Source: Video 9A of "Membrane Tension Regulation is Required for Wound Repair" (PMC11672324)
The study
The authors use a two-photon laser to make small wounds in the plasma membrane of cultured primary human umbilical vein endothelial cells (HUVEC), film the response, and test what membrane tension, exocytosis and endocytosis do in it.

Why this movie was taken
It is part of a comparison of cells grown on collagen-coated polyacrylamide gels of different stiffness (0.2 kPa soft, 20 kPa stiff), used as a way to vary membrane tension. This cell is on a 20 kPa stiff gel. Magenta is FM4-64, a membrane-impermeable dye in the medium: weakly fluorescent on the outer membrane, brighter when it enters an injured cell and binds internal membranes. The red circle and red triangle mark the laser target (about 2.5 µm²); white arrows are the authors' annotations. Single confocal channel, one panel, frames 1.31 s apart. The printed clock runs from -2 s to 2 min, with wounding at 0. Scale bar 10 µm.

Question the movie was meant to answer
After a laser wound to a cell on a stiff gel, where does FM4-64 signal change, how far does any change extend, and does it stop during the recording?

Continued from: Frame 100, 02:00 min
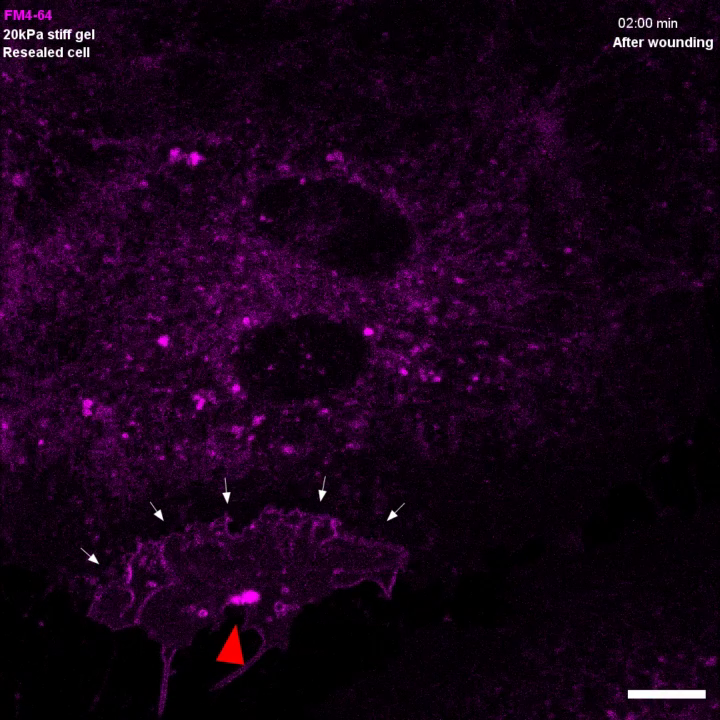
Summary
An intact HUVEC keeps FM4-64 out of its cytoplasm; a breach lets the dye reach inner membranes, so its spread reports how far and how long the cell stays open. Within 2 s of wounding, stained membrane collected at the breach and a graded rise already reached about 20 µm inward; by 12 s it reached about 35 µm. Wound-edge membrane drifted along the edge until about 9 s, sprang back and compacted into a clump. Overall signal stopped rising at about 24 s. Meanwhile organelles slid about 2 µm toward the nuclei, leaving a fixed band that condensed, by about 50 s, into a beaded arc some 40 µm long and about 11 µm from the clump. The arc then held to 2 min while its loops remodelled, and the margin outside kept about twice its original haze. The cell most likely closed itself off behind the wound and kept its cell body while leaving the damaged margin outside. Calcium, actin and vesicle identity were unmarked, so the mechanism remains inferred.

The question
FM4-64 rises first at the wound (1–2 s), and almost at once as a gradient in the cytoplasm, about 20 µm inward at 2 s and 35 µm at 12 s. The far side of the cell stays unstained apart from some puncta. The lasting change is the margin and its bordering arc, about 11 µm from the wound clump and 40 µm long. It stops: overall signal peaks at about 24 s, falls a little by about 43 s, then stays level to 2 min. In the paper's single comparison cells, dye signal nearly levelled within about 8 s on a soft gel, and kept rising to 2 min in a non-resealed cell on a stiff gel. This cell therefore fits resealing that is late but successful. The original hole is never seen to close, and one optical section cannot prove a sealed partition. The frames at 2, 12, 25 and 51 s and 2:00 show the sequence.

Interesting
1. The cell appears to isolate a whole strip of lamella, which stays spread and attached to its retraction fibres. One such fibre brightens about fourfold while one just outside the strip does not. Confidence is moderate: the non-resealed cell also develops membrane outlines around smooth patches near its wound, so an arc alone does not prove a seal. Photobleaching a cytosolic fluorescent protein across the arc, with z-stacks, would test continuity.

2. Organelles withdraw about 2 µm from the arc between wounding and about 45 s, and the gap left behind becomes darker than before wounding, while the neighbouring cell and the fibres hold still. Calcium-driven contraction may pull the cell body away from a fixed boundary; vesicles may also be consumed there. Confidence is high for the movement, low for its cause. Actin and endosome markers, with myosin and SNARE inhibition, would separate these.

3. Wound-edge membrane drifts slowly, then recoils about 3 µm in one frame near 9 s. An actomyosin-loaded tether may have slipped. Confidence is moderate for elastic recoil, low for its source. Faster imaging with an actin marker, myosin inhibition and soft gels would test this.

